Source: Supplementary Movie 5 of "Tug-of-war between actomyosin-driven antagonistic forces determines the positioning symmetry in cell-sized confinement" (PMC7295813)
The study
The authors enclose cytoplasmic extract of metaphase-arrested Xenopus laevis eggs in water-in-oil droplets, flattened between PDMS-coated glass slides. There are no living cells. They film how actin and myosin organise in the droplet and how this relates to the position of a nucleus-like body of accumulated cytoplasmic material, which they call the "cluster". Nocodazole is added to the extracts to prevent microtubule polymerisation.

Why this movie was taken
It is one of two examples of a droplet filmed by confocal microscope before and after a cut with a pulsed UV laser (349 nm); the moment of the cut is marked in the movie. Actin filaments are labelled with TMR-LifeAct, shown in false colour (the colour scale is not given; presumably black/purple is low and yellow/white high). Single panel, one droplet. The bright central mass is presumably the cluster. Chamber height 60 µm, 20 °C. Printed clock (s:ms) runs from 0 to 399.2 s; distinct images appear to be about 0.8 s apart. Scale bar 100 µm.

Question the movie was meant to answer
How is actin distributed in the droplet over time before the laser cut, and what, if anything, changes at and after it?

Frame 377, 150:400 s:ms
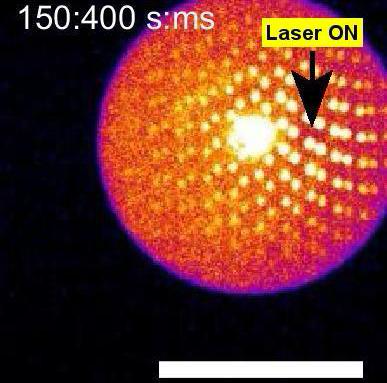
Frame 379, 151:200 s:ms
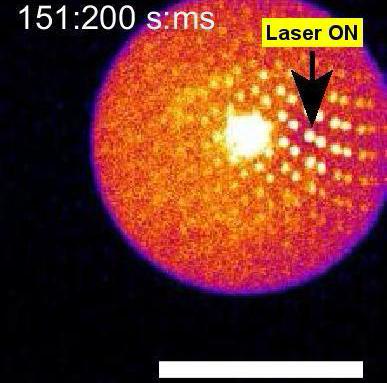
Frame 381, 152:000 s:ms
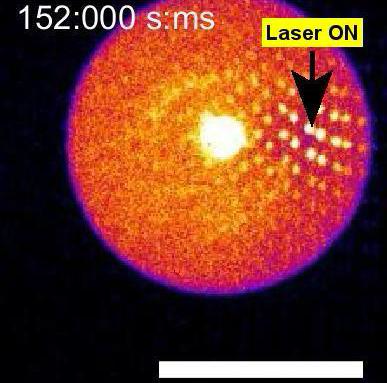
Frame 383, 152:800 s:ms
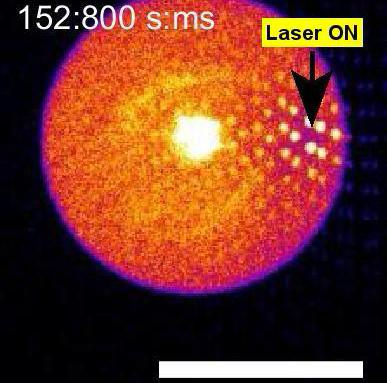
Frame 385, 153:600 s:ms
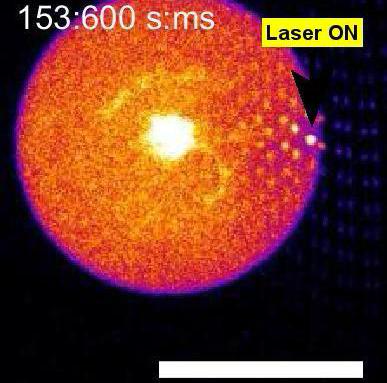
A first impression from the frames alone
The ring that follows the cut stays an open C toward the cut, although no slit ever opens in the network. Seen: the first ring closes all round, including through the dim flank. The second joins into a continuous C by about 174–182 s, open only toward the beam path, and its side opposite the cut keeps its speed of about 1 µm/s. Inference: the cut removed circumferential connectivity without releasing visible elastic recoil. That would suit a viscous, fast-turnover network in which contraction is generated locally and a closed ring only distributes it. Doubt: the second ring was patchy, with no detectable band in that sector just before the laser, and illumination there is weak.

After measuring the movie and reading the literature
Laser-cut actin ring stays open toward the cut
After a UV cut, the contracting actin ring in a frog-extract droplet becomes a C open toward the cut, as the authors report, and in both filmed ring cuts (2 of 2) the next wave, which they do not discuss, is missing or much weaker over a still wider sector on the cut side.

No sham exposure, no cut at another angle and no view during the cut exist, so nothing below proves cause.

In this droplet, bands of actin contract onto a central cluster. The first ring, filmed before any cut, closes nearly all round, including through the dim right flank (27 of 36 ten-degree bins). The second is cut by a UV laser that sweeps outward from about 30 µm from the centre to the edge. It ends as an open C: by 175-178 s none of the 5 bins facing the cut exceeds the ring-free maximum, while the arms beside them stand at 11-25%, and a synthetic 10% band there would be found in 4-5 of 5. The far side goes on inward at about 1.1 µm/s; the arm above the cut stalls for about 20 s where ring 1 moved in steadily. So the open C and the far-side speed are real.

The authors already show it. Supplementary Fig. 5b is this droplet, and its legend says some opened rings contracted along the arcs. They read the opening as lateral tension in the ring.

The reader's claim that no slit opens, so no elastic tension was released, cannot be tested: scattered UV light covers the droplet during the cut. Some measurements also go against a clean, immediate opening. Weak signal, partly above threshold, lingers across the sector until about 164 s, and the band there just before the cut is marginal and below the injection limit. Movie 4, full before and open after, is the cleaner case.

The reader's mechanism is only partly supported. The far side fits locally generated contraction. The stalled near arm suggests that connection around the ring contributes to inward motion there (inference).

One feature goes beyond the paper. The next wave, about 140 s later, is missing over a wider sector in 2 of 2 ring-cut droplets: 0 of 13 bins here, where a 10% band would be found in 9-12 but a 5% band in only 1-7; and 5 of 12 sectors in Movie 4, whose before-cut wave fills all 12. Two weak bins reappear here at 318-321 s. Bleaching is unlikely, because background was even again before that wave. Cluster position is unlikely, because the cluster sat further right during closed ring 1. Lasting UV damage or an unrelated asymmetric decline remain open: uncut Movie 1 rings close, but uncut Movie 2 shows occasional partial arcs.

In sum, an already reported result with a small unreported lead. The test is sham exposure and cuts at several angles, followed for several waves.

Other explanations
(a) Ring 2 was already weak or open toward the right and the cut only re-centred the gap: about 30% for this droplet. For: bins at 10-20° and the 30° sectors at 0-60° are at noise before the laser. Against: low sensitivity, marginal bins at -10, 0 and 30°, and Movie 4, where rings were full before.
(b) Dye bleaching hides an intact band: about 5%. Background loss was only about 13% and was even again by about 196-208 s.
(c) Dim illumination hides the band: <5% for a band of 10% contrast or more; a 5% band could be hidden.
(d) Off-centre cluster absorbs the near-side wave: about 10%. The cluster was about 5-7 µm right of centre during closed ring 1 and about 3-4 µm during ring 3; not measured in Movie 4.
(e) Waves decline with time or imaging: about 25% as contributor to ring 3. Movie 2 has occasional partial arcs without a cut; against, both post-cut waves are open on the cut side.
(f) Purely viscous network with no stored elasticity: not testable here.

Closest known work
PMC7295813 (source, opened): same droplet and same C shape, attributed to lateral tension. Left as new: only the more open next wave (2 of 2 cut droplets) and the far-side/near-arm speeds (one droplet).
PMC12916326 (opened, passages): zebrafish cytokinetic band cut by laser recoils about 7.8 µm in 10 s and heals in about 15 s; after continuous cutting the rest still ingresses while the cut area does not. Same: an open arc keeps contracting. Different: visible recoil, fast healing, microtubule anchoring.
PMC13639344 (opened, passages): review of these droplets; in small droplets with off-centre clusters the waves become asymmetric; no ring ablation in passages returned.
PMC7173961 (opened, passages): contracting networks with turnover in extract droplets; no ablation in passages returned.
PMC5673306 (abstract only): laser microsurgery of tension in cytokinetic cortex.

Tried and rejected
Bleaching and dim illumination as the cause of the gap. Subtracting a fixed pre-cut image as flat field: it left stage-shift errors and was replaced by a camera-coordinate model. Deciding whether a pre-cut band existed at 0-60°: failed the injection test. Faint V-shaped ridge across the cut sector at 155-164 s: a bowed remnant or the edge of the dimmed zone, undecided. Cluster shift of about 0.6 and 1.1 µm across the laser period: confounded with the approaching ring, not called recoil. Automatic ring completeness in Movie 2: too insensitive.

